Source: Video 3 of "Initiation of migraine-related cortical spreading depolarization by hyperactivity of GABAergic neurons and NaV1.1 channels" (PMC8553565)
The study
The authors use acute mouse brain slices, in vivo recordings and a computational model to ask how cortical spreading depression (CSD, a wave of depolarization linked to migraine aura) starts. They use a NaV1.1-enhancing toxin, optogenetic stimulation of GABAergic neurons, and focal KCl.

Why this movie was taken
It is a test of whether a brain area other than the neocortex, here the dorsal striatum, can generate such a wave in their slices. A short puff of 130 mM KCl (500 ms, 10 PSI), a classical CSD stimulus, is delivered from the upper pipette; the lower pipette is the extracellular field potential electrode. There is no fluorescent marker: this is intrinsic optical signal imaging of transmitted light. Left panel, raw images; right panel, the same field processed to highlight changes. The printed clock is min:sec, 00:00 to 01:06; recorded at 5 images/s. No scale bar is visible in the frames. The genotype of this slice is not stated.

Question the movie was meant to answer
Does the optical signal change after the KCl puff, and if so where, when and how far?

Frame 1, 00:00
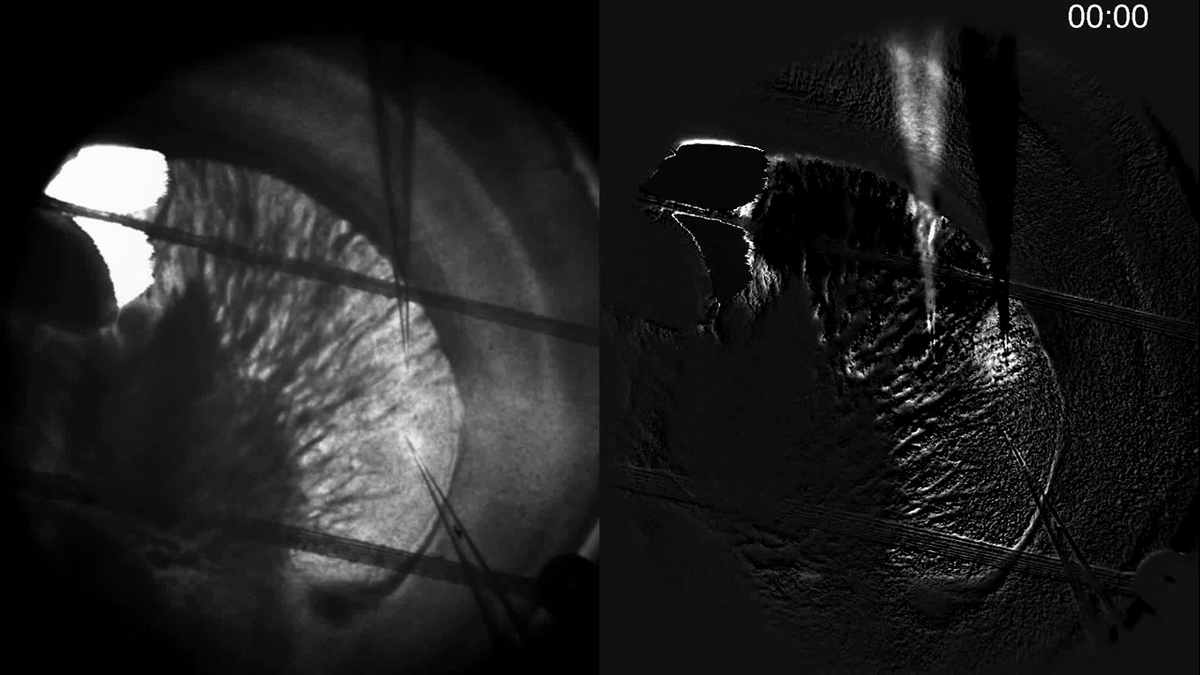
The tissue is an acute mouse brain slice, kept alive without blood flow. The dorsal striatum is mostly GABAergic spiny projection neurons, with interneurons and astrocytes, crossed by myelinated fibre bundles that scatter light and give it its dark streaks. The curved external capsule separates it from the neocortex; the clear gap on the medial side is probably the lateral ventricle. At rest, Na+/K+ pumps and astrocytes hold extracellular K+ near 3 mM. The 130 mM KCl puff challenges that control: if K+ outruns clearance, neurons depolarize, release more K+ and glutamate, and can recruit their neighbours in a self-sustaining wave. Cells then take up water and swell, which changes light scattering, so the optical signal reports depolarization only indirectly.

Most of the striatum and the cortex look quiet, with only static texture along fibre bundles and the capsule. However, striatum around the KCl pipette tip already transmits more light than in the reference, in a compact patch that stops short of the recording electrode. Placing the pipette probably left this mark, by pressing on the tissue or leaking a little KCl: the pipette's second, bright ghost shows it moved since the reference. An early response to the puff cannot be excluded from one frame. Nothing yet shows propagation; the test is whether a change spreads beyond what diffusing K+ could reach.

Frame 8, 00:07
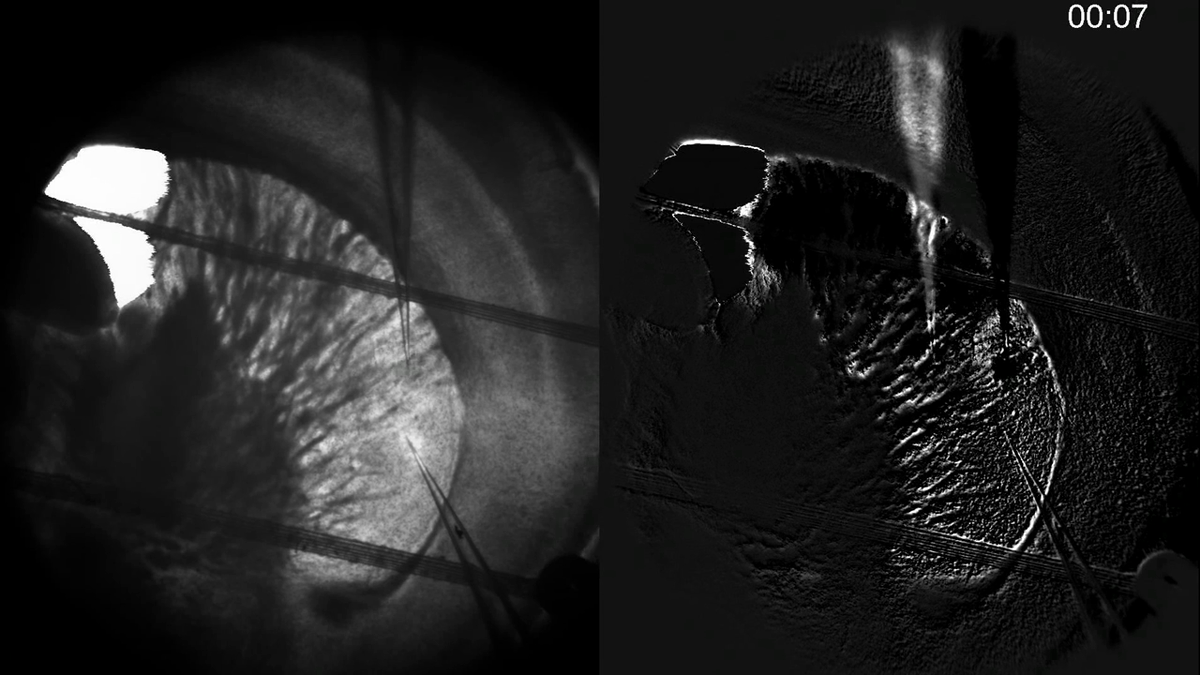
The KCl puff has probably just reached the striatum. Between 00:02 and 00:04, tissue at the pipette tip switches abruptly from transmitting more light than the reference to transmitting less. Locally, K+ is probably high enough to depolarize spiny neurons, interneurons and their processes directly, driving ion and water entry. Dendritic beading could then scatter more light, though tissue pushed aside by the jet could also darken it. The dark core outlasts a 500 ms ejection by seconds, so a purely transient pressure effect is less likely.

By 00:07 the core has at least tripled in area since 00:04, but its edge advances less each second, as diffusing K+ would, and it is still well short of the recording electrode. Ignition and local K+ diffusion both remain possible. Faint speckled change appears toward the capsule. The sharper relief along the capsule and fibre bundles probably reflects slight tissue movement, not a wave.

The bright patch stays steady until this switch, so it precedes the puff and is no sign of a wave.

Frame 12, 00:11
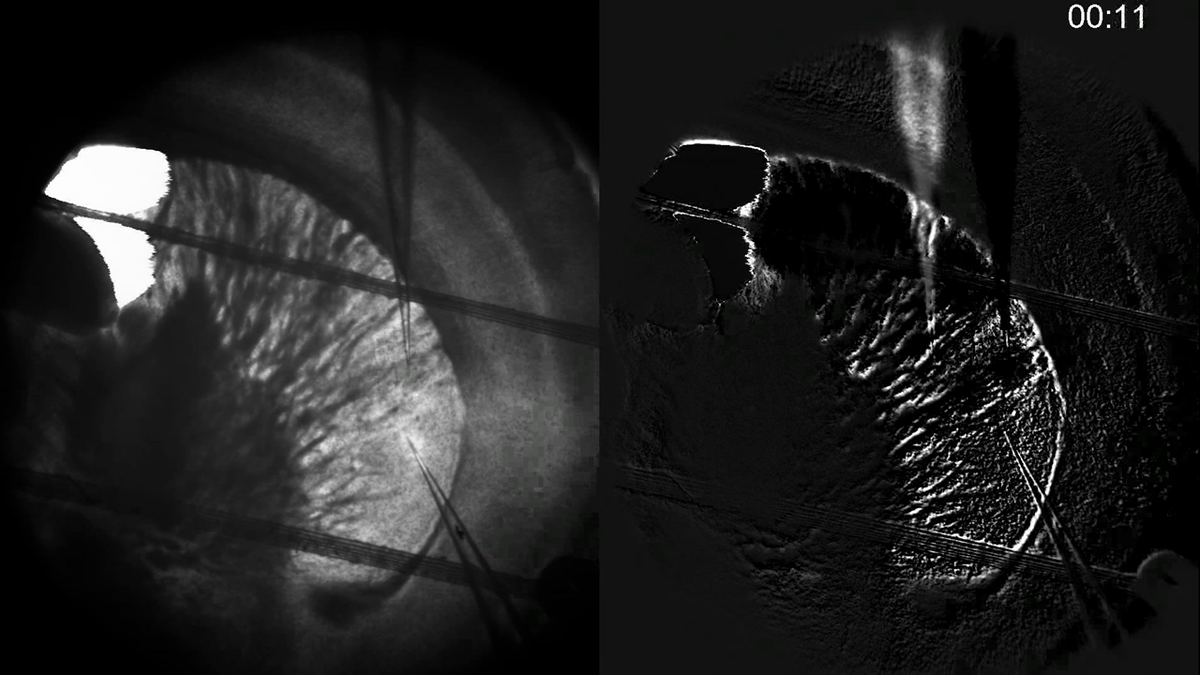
The KCl-triggered disturbance is spreading slowly through the striatum around the pipette, seconds after a 500 ms puff should have ended. The compact dark core loses its sharp edge as neighbouring tissue darkens, now mostly on its medial and ventromedial side and hardly at all toward the capsule, while the bright patch beside the tip fades gradually. This continuing change argues further against a pure jet effect. More spiny neurons and their processes are probably being depolarized and swelling as K+ exceeds what pumps and astrocytes can clear. The lopsided growth suggests that ejected solution is also drifting that way, since diffusion alone should spread more evenly.

Between the core and the capsule, patchy tissue brightens progressively. Cell swelling can reduce scattering and so raise transmission before dendritic beading lowers it, although striatum also shifts slightly toward the capsule, which could look similar.

The striatum at the recording electrode keeps its resting texture. The outer cortex dims by roughly a tenth without any bright phase, far from the pipette, so a lighting or bath change is likelier than a wave; no coherent front has crossed into cortex. The spread is still short enough for K+ diffusion, so ignition of a self-sustaining wave is plausible but unproven.

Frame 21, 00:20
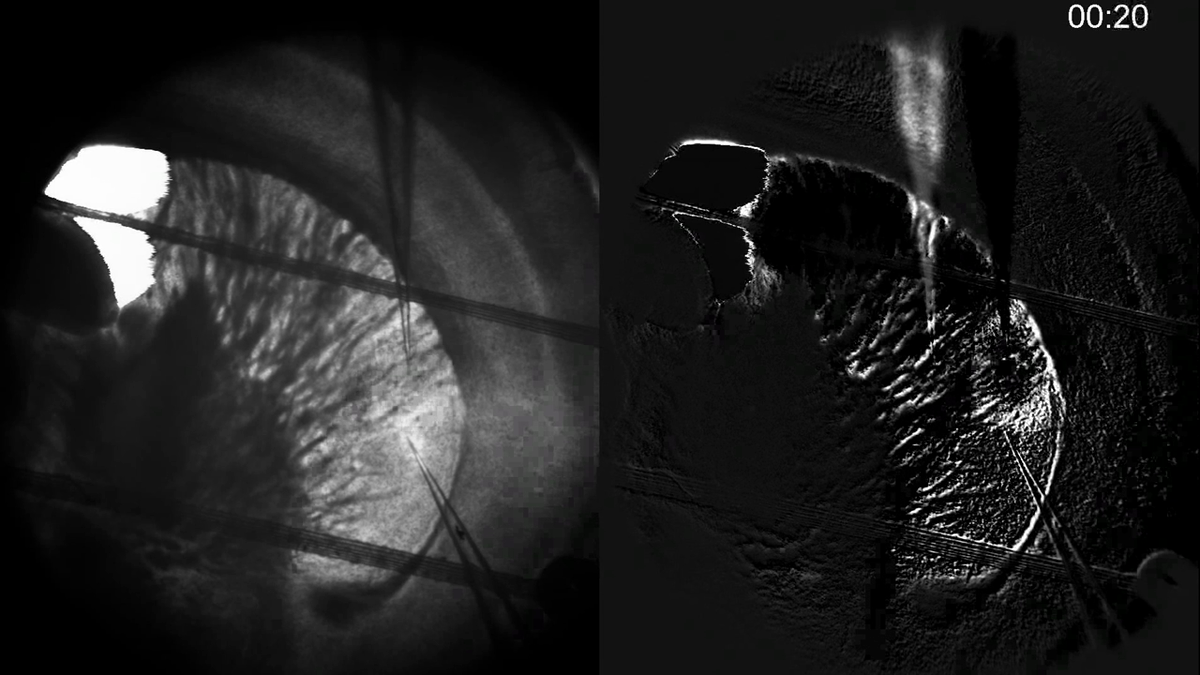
The striatum has probably ignited a spreading depolarization. From about 00:12, tissue on the capsule and electrode sides of the dark core brightens into a coherent arc, which widens, intensifies and advances to about the electrode tip by 00:20. Passive K+ diffusion should weaken and slow with distance, so a response that strengthens as it travels favours regeneration: newly depolarized spiny neurons probably release K+ and glutamate, pushing their neighbours past threshold. The arc's higher transmission fits cells taking up water, and tissue just behind it falls below its starting level within seconds, probably through dendritic beading or other scattering changes.

A separate dark streak runs from the core ventromedially across the fibre bundles and past the lower thread by about 00:18. It moves several times faster than the bright front, too fast for a wave that covers a few millimetres per minute in other tissue, and it shows no bright phase. It is probably ejected KCl solution carried over the slice by bath flow, so it marks the stimulus, not recruitment.

Striatum dorsal to the core brightens briefly too, but the sustained advance is along the capsule's inner side toward the electrode. No front appears in cortex. Without the field-potential trace, depolarization at the electrode remains inferred, and continued travel beyond it would be the stronger test.

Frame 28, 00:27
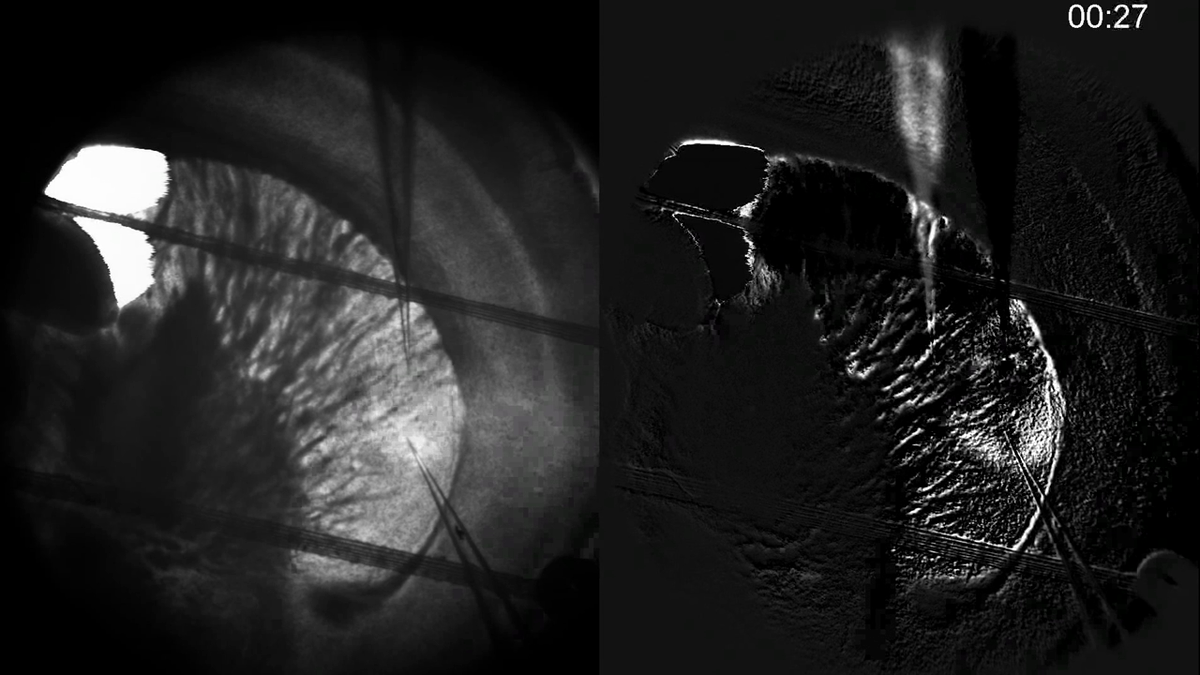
The striatal spreading depolarization now passes the test set earlier: its bright front reaches the recording electrode, then continues beyond it, widening into a crescent from the external capsule into striatum medial to the electrode. The raw image also brightens around the tip. More than 20 seconds after the puff began to act, the front is still strong and shows no obvious slowing, which argues against K+ simply diffusing from the pipette. Spiny neurons at the front are probably depolarizing and releasing K+ and glutamate, renewing the stimulus for the next cells while water entry raises light transmission.

The band's rear edge advances too, so each region brightens only transiently. Tissue behind it turns darker and mottled, while the original dark core loses contrast and breaks up. That could be partial recovery or a mixture of swelling and beading; neither can be resolved here.

The wave follows the capsule's inner side without visibly entering cortex. White matter has few of the neuronal somata and dendrites that sustain regeneration, so it probably acts as a barrier.

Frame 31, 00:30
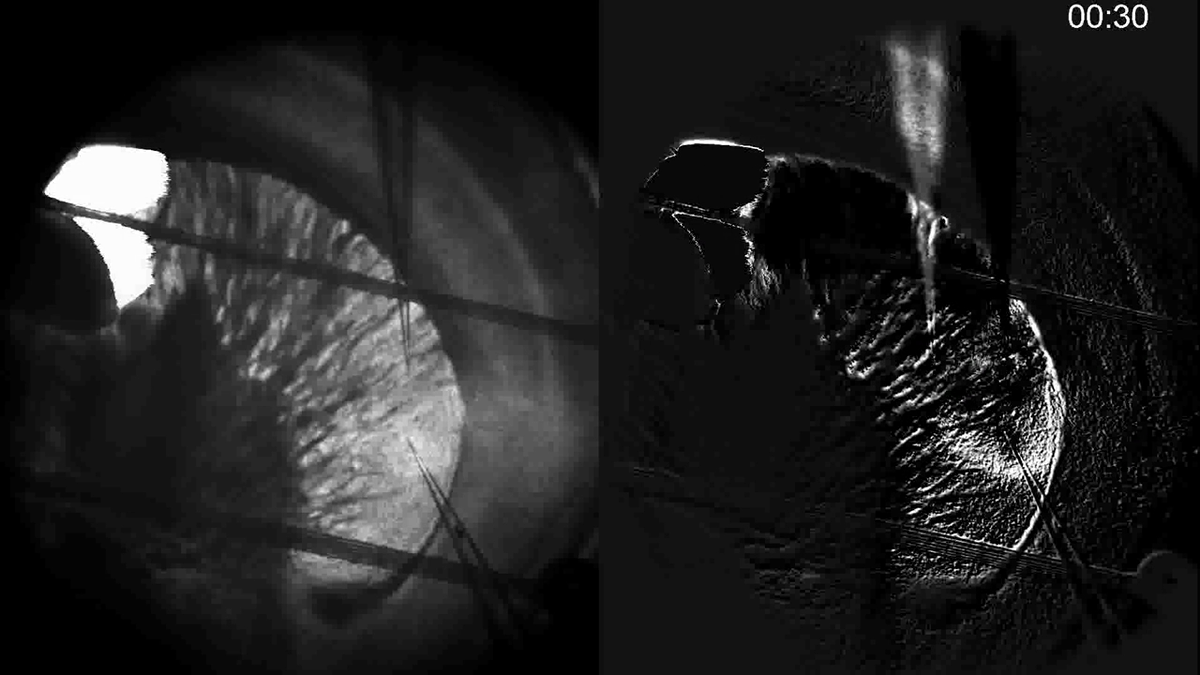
The spreading depolarization keeps renewing itself in ventral striatal tissue beyond the recording electrode. In three seconds its bright front moves a short distance further from the KCl pipette, while its medial limb stays bright among the fibre bundles. Spiny neurons ahead of the front are probably being recruited by K+ and glutamate released behind it, so the signal does not fade as it travels. Without a scale bar, its speed cannot be checked against the few millimetres per minute known for spreading depolarization elsewhere.

The rear edge advances too and is now near the electrode tip, with tissue just behind it darkening. The swelling-related rise in transmission therefore lasts only seconds at each place, but its end need not mean repolarization: neurons may still be depolarized as beading or other scattering changes take over.

Striatum beside the capsule stays bright longer, perhaps because its cells recover later or because slight tissue displacement adds contrast at this edge. The cortex shows no front, which still fits a white-matter barrier.

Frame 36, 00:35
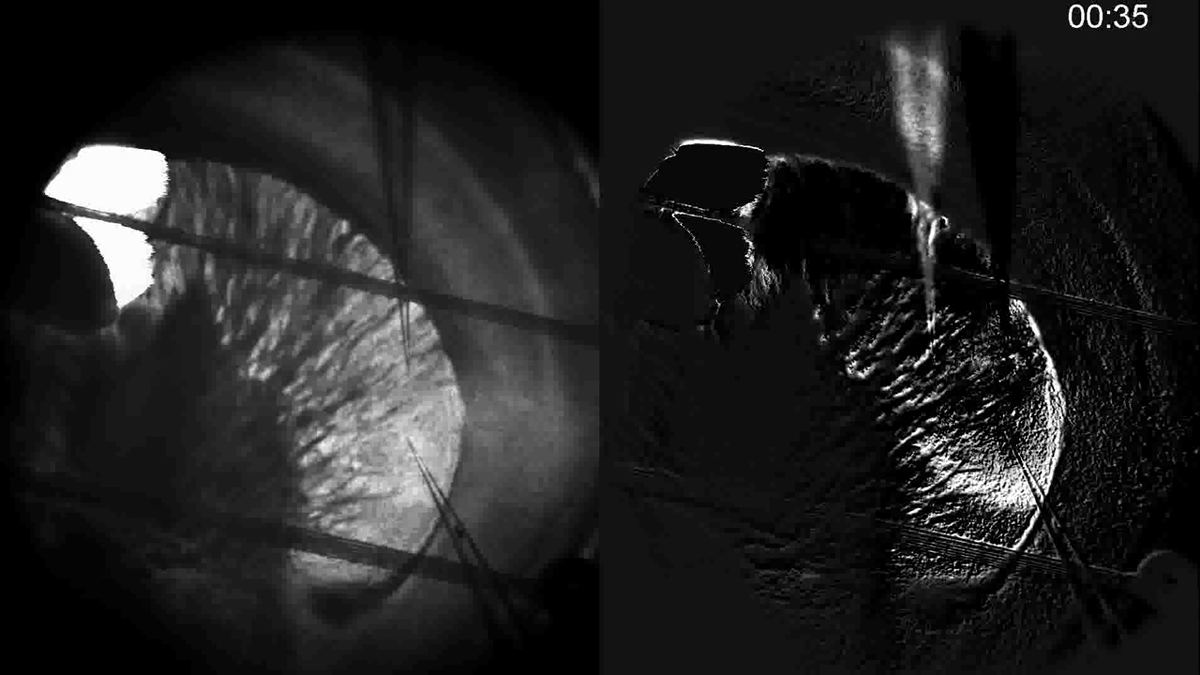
The spreading depolarization keeps invading ventral striatum, and its front both intensifies and moves faster than when it first left the KCl pipette, by roughly one and a half times. By 00:35 the bright band lies clearly beyond the electrode tip, farther down the capsule's inner side. About half a minute after the puff, K+ diffusing from the pipette should be slowing and weakening, so a quickening front is hard to explain without local regeneration by newly depolarized neurons. If this striatum is about 2.5–3 mm tall, as is typical in adult mice, the front now moves at very roughly 2–3 mm/min, within the range known for cortical waves; KCl-evoked waves in rat cortical slices average 1.7 mm/min [PMC8094470].

The medial limb broadens too, brightening mainly in the grey matter between fibre bundles. This fits swelling of spiny-neuron dendrites and astrocytes there, while the myelinated bundles probably contribute little to regeneration.

Behind the front, tissue at the electrode tip dims as the rear edge passes, but the strip beside the capsule stays bright. The cortex still shows no front.

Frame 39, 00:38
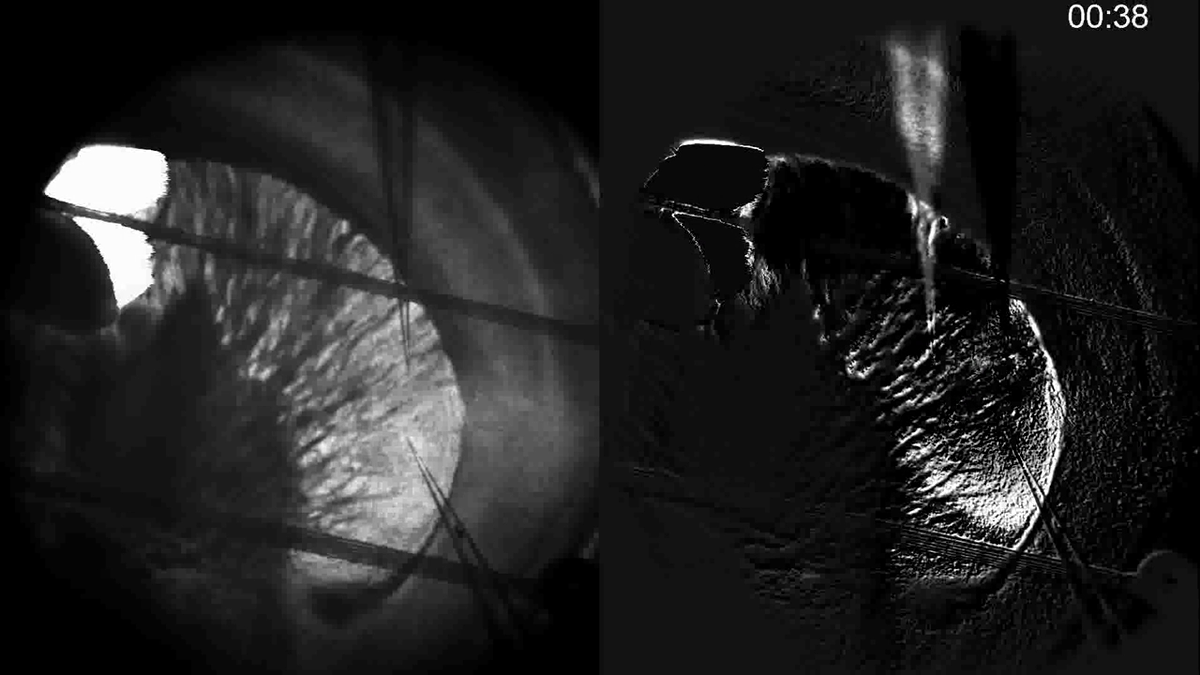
The spreading depolarization keeps recruiting ventral striatum, and its bright front now nears the lower slice-holding thread without visibly weakening. The lateral part, near the capsule, still leads, while the medial limb also shifts ventrally between the fibre bundles. This slant may mean that recruitment is slower where myelinated bundles interrupt the grey matter, although the wave's starting position could produce the same shape.

The rear edge follows, so tissue medial to the electrode tip dims and no second bright band re-enters it. In other spreading depolarizations, neurons just invaded are refractory: their sodium channels are inactivated and their ion gradients run down until Na+/K+ pumps restore them. That probably helps keep this wave moving away from the KCl pipette, though these few seconds cannot measure refractoriness.

The mottled tissue around the original core changes little, suggesting recovery there is slow. The capsule-side strip persists, and cortex still shows no front.

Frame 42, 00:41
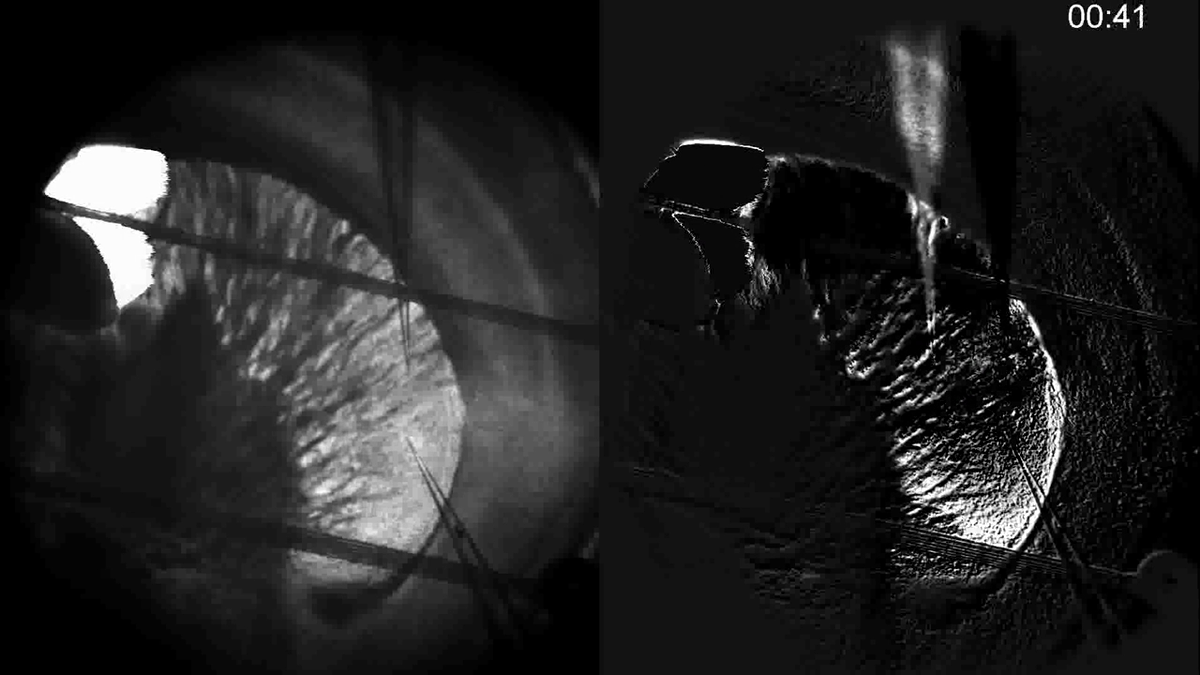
The spreading depolarization has now recruited the grey matter up to the lower slice-holding thread, most strongly beside the capsule, and it arrives undiminished. The medial limb also brightens and moves ventrally between the fibre bundles, so myelinated bundles slow recruitment at most and do not stop it. Spiny neurons there are probably still passing K+ and glutamate forward through the continuous grey matter between them.

The rear edge keeps pace, and tissue around and just beyond the electrode tip dims further. Swelling-related brightening therefore still passes as a travelling band instead of accumulating across the striatum.

The striatum beyond the thread keeps its earlier texture, with no clear front yet. The thread hides the tissue directly beneath it and may compress it, so a pause here would not prove that the wave had stopped. Farther medially, the slice transmits too little light to exclude invasion. The cortex shows no front.

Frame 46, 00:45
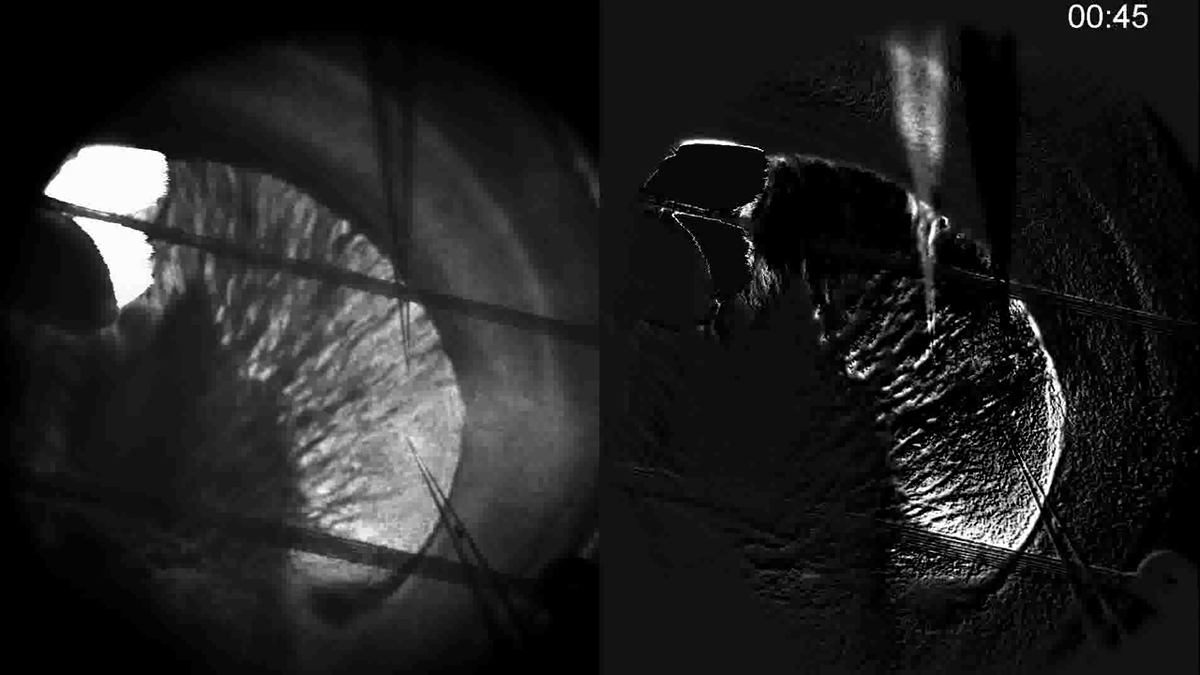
The spreading depolarization is now finishing its sweep of the striatum above the lower slice-holding thread. Tissue just above the thread stays bright from the capsule into the medial limb, while the rear edge keeps advancing, so the band narrows against the thread. The last neurons and astrocytes recruited here are probably still swollen, while those invaded earlier, beyond the electrode tip, have already passed into the dimmer phase.

This narrowing could mean that the front has slowed or stopped, or only that its leading part lies hidden beneath the thread. Striatum on the far side shows no clear new front, so the movie cannot yet separate these options. Little striatum may remain there, and compression by the thread could also hinder recruitment.

Striatum around the KCl pipette does not light up again, and the cortex stays quiet, so there is still only one wave, confined to the striatum.

